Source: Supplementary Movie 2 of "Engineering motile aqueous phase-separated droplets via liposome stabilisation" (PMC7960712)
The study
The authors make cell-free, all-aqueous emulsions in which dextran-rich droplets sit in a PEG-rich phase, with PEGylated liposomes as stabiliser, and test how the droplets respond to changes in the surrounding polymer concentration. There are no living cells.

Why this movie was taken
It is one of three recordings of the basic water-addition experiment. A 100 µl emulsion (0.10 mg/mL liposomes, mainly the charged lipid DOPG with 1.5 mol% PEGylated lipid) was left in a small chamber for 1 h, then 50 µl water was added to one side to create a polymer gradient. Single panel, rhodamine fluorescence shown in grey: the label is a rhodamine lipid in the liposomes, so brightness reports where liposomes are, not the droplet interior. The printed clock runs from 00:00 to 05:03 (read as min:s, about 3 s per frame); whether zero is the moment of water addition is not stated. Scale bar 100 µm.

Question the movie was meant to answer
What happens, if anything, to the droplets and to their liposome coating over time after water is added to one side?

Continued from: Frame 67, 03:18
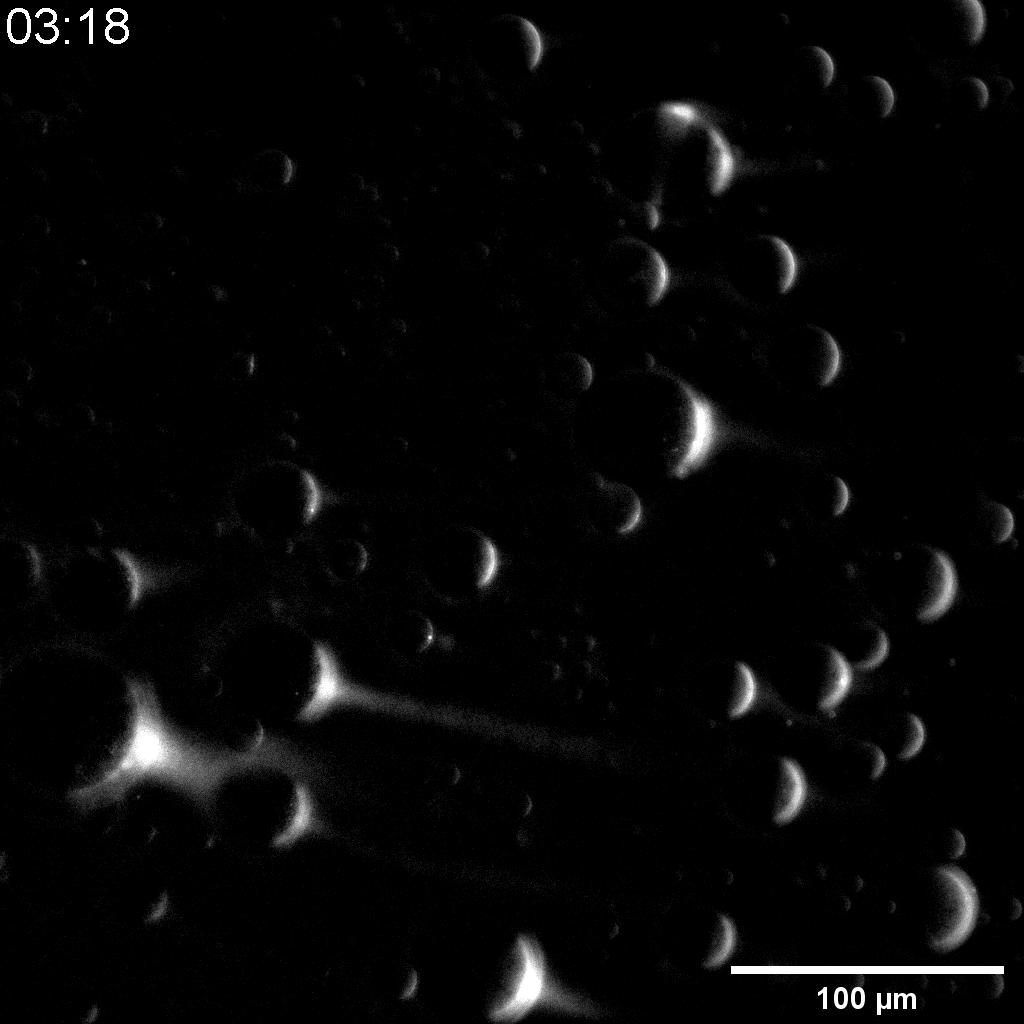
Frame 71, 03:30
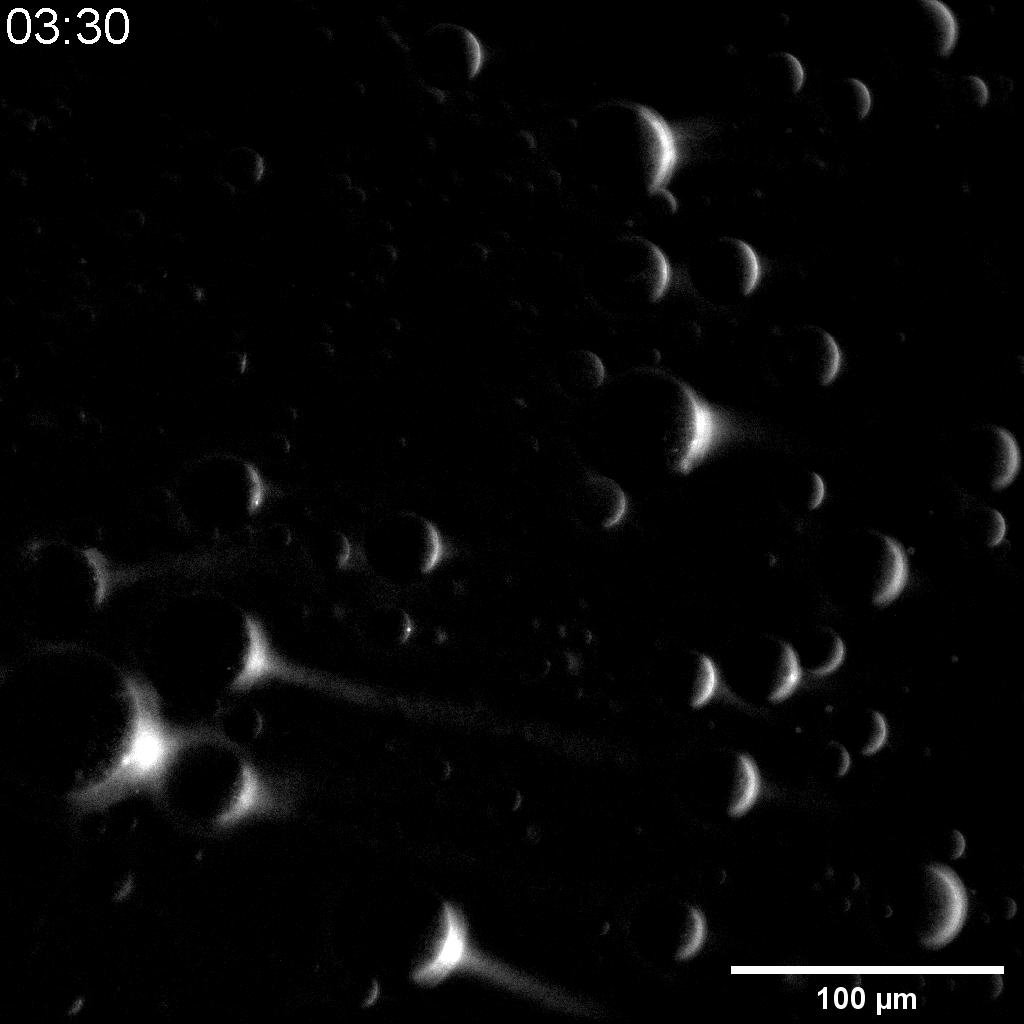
The recently fused droplets now re-gather their coats and pick up propulsion. On the top pair's product, the flank patch is swept into one rear cap by 03:21, and the droplet then makes about 1 µm/s, against 0.4 before, with a fan of shed liposomes behind. A small droplet beside it drifts rearward, against the general migration, and settles against the cap, consistent with backward surface flow dragging neighbours. The slower tailed droplet decelerates against the droplet ahead, then its rear jumps forward by 03:30 as that neighbour's outline disappears and a grainy patch appears near its front, so they have probably just fused.

Front speeds diverge: the bottom droplet rises to about 2.7 µm/s with a lengthening tail, while the large merged droplet drops to about 2.4 as it passes the stalled one, perhaps from drag or a locally disturbed gradient. A mover at 1.8 µm/s pushes its bare front through the stalled droplet's plume, compressing the liposome haze without fusing. The stalled and central large droplets remain fixed.

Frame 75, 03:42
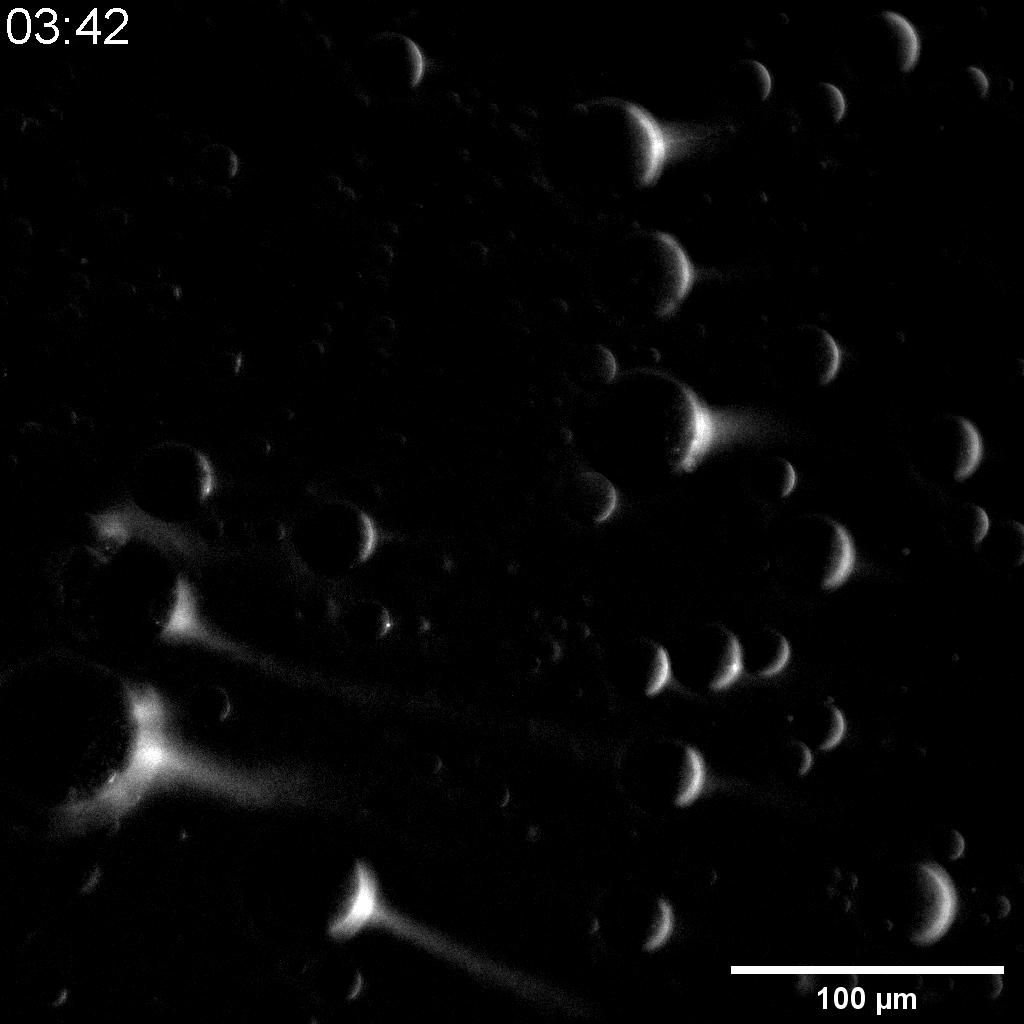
Several pressed contacts fail almost together: between 03:39 and 03:42 the follower in the stalled droplet's plume, the pair below the top droplet and probably the large tailed mover's contact all fuse. The mover had slowed to about 1.4 µm/s against the droplet ahead. Its rear then jumps about 14 µm forward as its neighbour's outline vanishes, probably pulled in by interfacial tension as the fused droplet rounds up. The neighbour's liposomes are left as a grainy flank patch, not yet swept back.

The stalled droplet keeps a lobed coat and gains the follower's plume, again suggesting slow re-gathering on a crowded rear. Two small droplets are also lost beside larger ones, including the one drawn to the top droplet's cap, and were probably absorbed.

The bottom droplet reaches about 3 µm/s and deeper ones about 1.1–1.7. The central large droplet stays fixed as its plume lengthens, while a small neighbour slides roughly 6 µm rearward along its flank, supporting active surface flow without travel.

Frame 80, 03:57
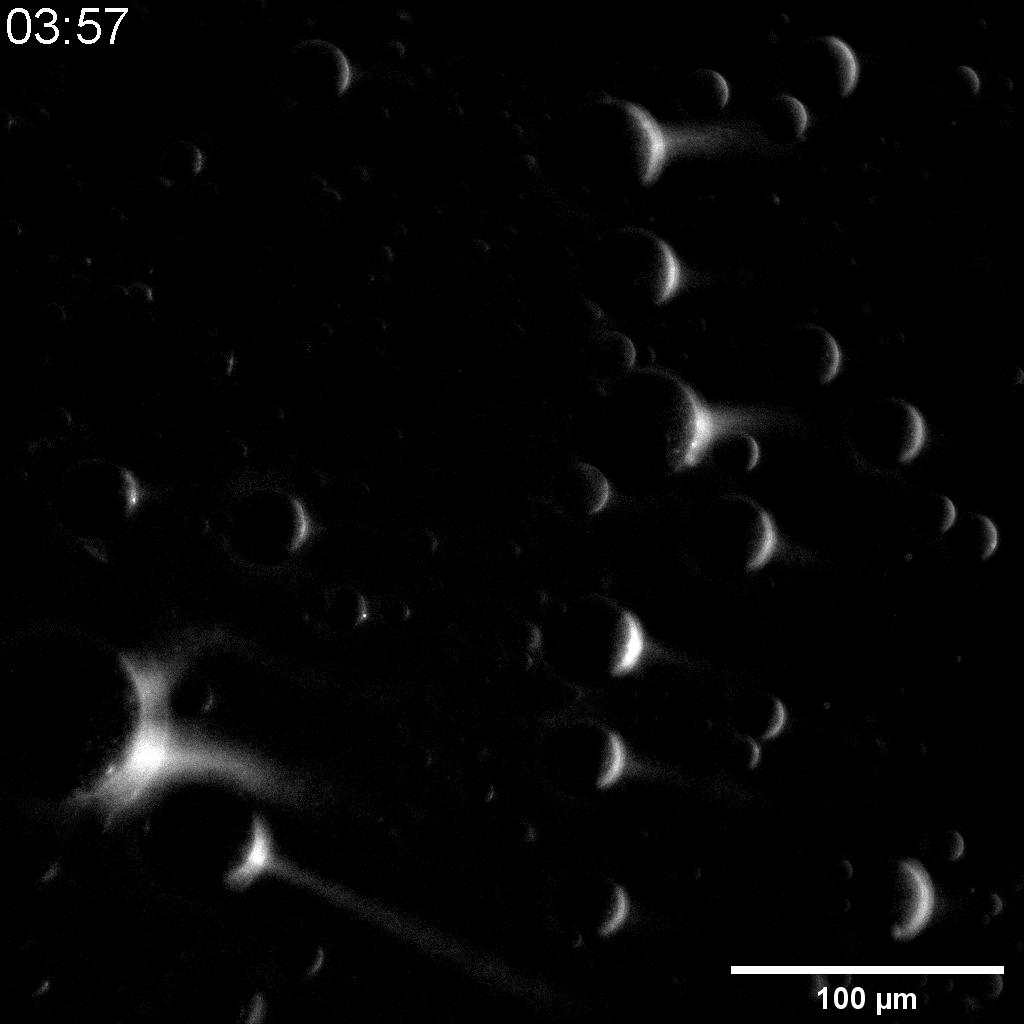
The strongest mover and the stalled largest droplet become one compartment. By 03:45 the mover's outline and cap are gone, the stalled droplet's coat reaches farther up its rear, and the mover's old tail springs from that extended coat. The tail then fades and bends as its supply ends. The pooled coat keeps two lobes for at least 12 s, again suggesting slow re-gathering on a crowded, non-travelling droplet.

A row of three capped droplets also becomes one: the rear two fuse by 03:45, and the leader joins them by 03:54. The product gathers a bright rear cap and a short tail by 03:57.

The gradient still drives the bottom droplet at about 2.9 µm/s, now bending the stalled droplet's plume without fusing, and deeper droplets at 1.3–2.0. The central large droplet stays fixed while a neighbour slides another 8 µm rearward. The top product is fixed too, so its earlier 1 µm/s was probably partly reshaping after fusion, not sustained travel.

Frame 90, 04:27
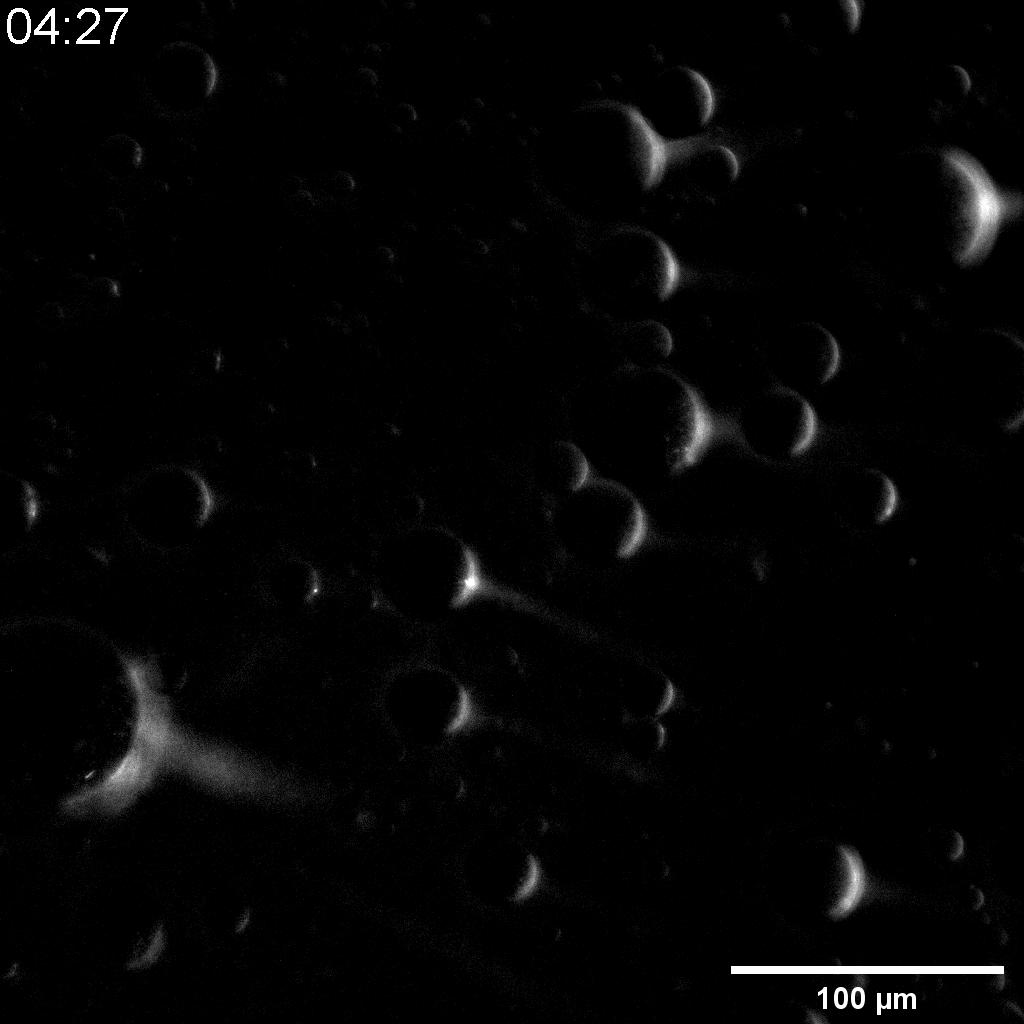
The stalled largest droplet now absorbs the bottom mover, which had slowed from about 2.9 to 2.1 µm/s alongside it. By 04:06 the mover's outline and cap are gone and its old tail springs from the stalled droplet's coat, then fades, as expected once its source is lost. Over the next 20 s the lobed coat smooths into one broad, dimmer crescent with a plume. Surface flow therefore still re-gathers liposomes on this crowded droplet, only slowly, with shedding probably removing some.

Mobilisation has reached the large droplet by the scale bar, nearly fully coated at clock zero: it now travels at about 0.7–0.9 µm/s with its liposomes drawn into a rear cap and short tail. The two tailed droplets behind the stalled one make about 2 µm/s. The central large droplet remains fixed as a follower presses into its plume. A small neighbour slides about 14 µm rearward along its flank, again suggesting strong surface flow, while another in its plume is lost, probably absorbed.

Two front-to-back pairs also fuse, by 04:18 and 04:27. A large droplet with a dense cap and a tail enters from deeper in the emulsion, perhaps enlarged by coalescence there.

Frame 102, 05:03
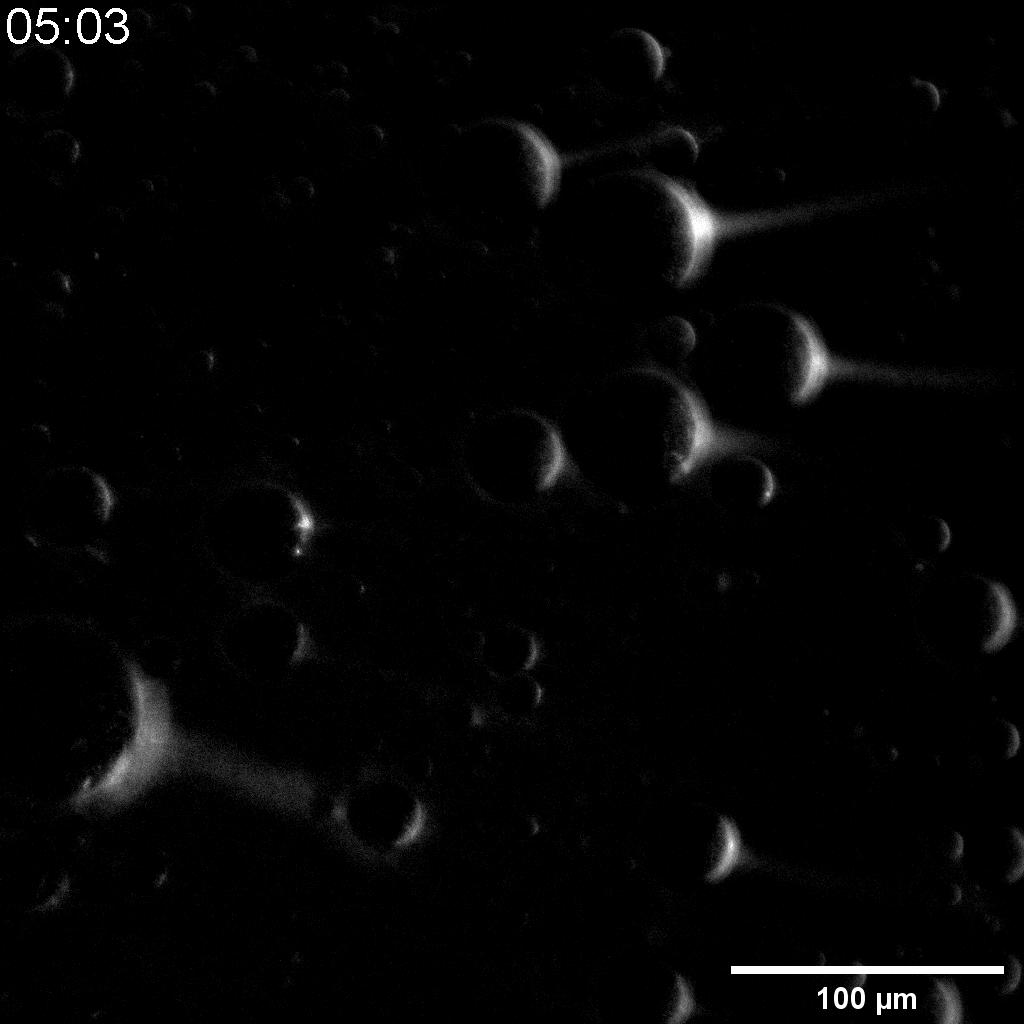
Propulsion continues as the record ends, and a droplet that had resisted now travels. The large top droplet absorbs a flank neighbour by 04:30 and holds still until about 04:45, then advances at about 2.4 µm/s, leaving a small droplet that had pressed its cap behind in its liposome trail. Its contact was therefore reversible. Fusion alone did not release it, so strengthening drive, or a push from the large mover approaching behind, is likelier.

That mover keeps about 2.9 µm/s and fuses with the droplet ahead by 04:54; the flank patch this leaves is swept back by 05:03. A second large, tailed droplet from deeper makes about 2 µm/s and loses its forward neighbour by 04:57, when its rear jumps about 18 µm in 3 s, as expected if the fused pair rounds up. Below the central droplet, a follower and the smaller droplet ahead also fuse by 04:30. The fixed central droplet takes in its own follower by 04:42, yet still does not travel.

The stalled largest droplet keeps its plume; a mover entering it acquires a liposome halo around its dark interior, probably displaced shed material.

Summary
Dextran-rich droplets, stabilised in a PEG-rich phase by rhodamine-labelled liposomes, act as cell-free protocell mimics that probably turn an uneven polymer environment into surface flow. At 00:00 nearly all droplets already carry a liposome cap on one side, with a bare face opposite. By 00:27 those nearest the bare-face side migrate bare face first at 0.5–1.2 µm/s. Movement spreads into the denser group from about 01:51, and the fastest droplets reach about 3 µm/s by 03:42. The likely engine is Marangoni flow: lower interfacial tension on the dilute side sweeps liposomes rearward and pushes the droplet forward. As drive rises, many caps narrow and shed liposomes into trails, present behind a leading droplet by 00:27, clear in the dense group by 02:33 and long by 03:18. Unequal speeds press droplets together, and repeated coalescence, densest around 02:06–02:18, together with exit from the field, leaves fewer, larger droplets by 05:03. Most fused coats re-gather at the rear within seconds. Two large droplets shed liposomes but never travel.

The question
The movie answers partly. It clearly shows that droplets keep polarised coats, migrate in a shared direction with bare faces leading, shed liposomes from the rear and coalesce. Polarity is plain at 00:00; migration and its inward spread show across 00:00, 01:51 and 02:33; trails show at 02:33, 03:18 and 05:03; an unfinished coat rearrangement shows at 03:18. How polarity arises is mostly missed, because caps exist in the first frame. The paper's companion recording of the same experiment fills this gap: its droplets start nearly fully coated, and two large ones lose the coat from the future front while the rear brightens, before they advance, which fits surface flow better than bulk flow. This movie lacks a no-water control, the position of the water and any measure of polymer concentration, tension or flow. In the companion recording with PEG-rich phase added, packed droplets stay in place; in the one without liposomes some droplets still move, so liposomes report and perhaps modify the motion but are not required. PEG–dextran tension does fall toward the critical point on dilution (PMC6465328), and Marangoni surface flow runs from low to high tension (PMC6956199). Water as the cause here, movement toward it and the Marangoni mechanism nevertheless remain inferences.

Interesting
Surface flow and travel can uncouple. The central large droplet's rear stays within about 3 µm of its place for 5 min, apart from brief reshaping after fusion, while its plume grows and a small neighbour slides rearward along its flank. It may be a chamber-held pump. I am confident it stays put, but only moderately that it pumps. Tracer beads, z-stacks and non-stick chambers would test this.

Polarity may create a fusion-prone front. Many mergers join a follower's bare face to a leader's cap, some only after seconds of contact, as if a liposome-rich film drains slowly. Flank fusions also occur, so confidence is moderate. Counting contacts by orientation, while varying liposome dose and labelling the dextran, would test it.

Shedding may deplete stabiliser and so promote further fusion. Trails clearly originate at caps, and bleaching looks minor, since the broad coat by the scale bar held its brightness for the 3 min it stayed still. The feedback is still speculative, because fusion also reduces total surface and dimming could reflect focus. Liposome budgets per droplet would test it, and replenishing liposomes should slow fusion. Differently labelled dextran and lipid would show whether trails also carry droplet contents.

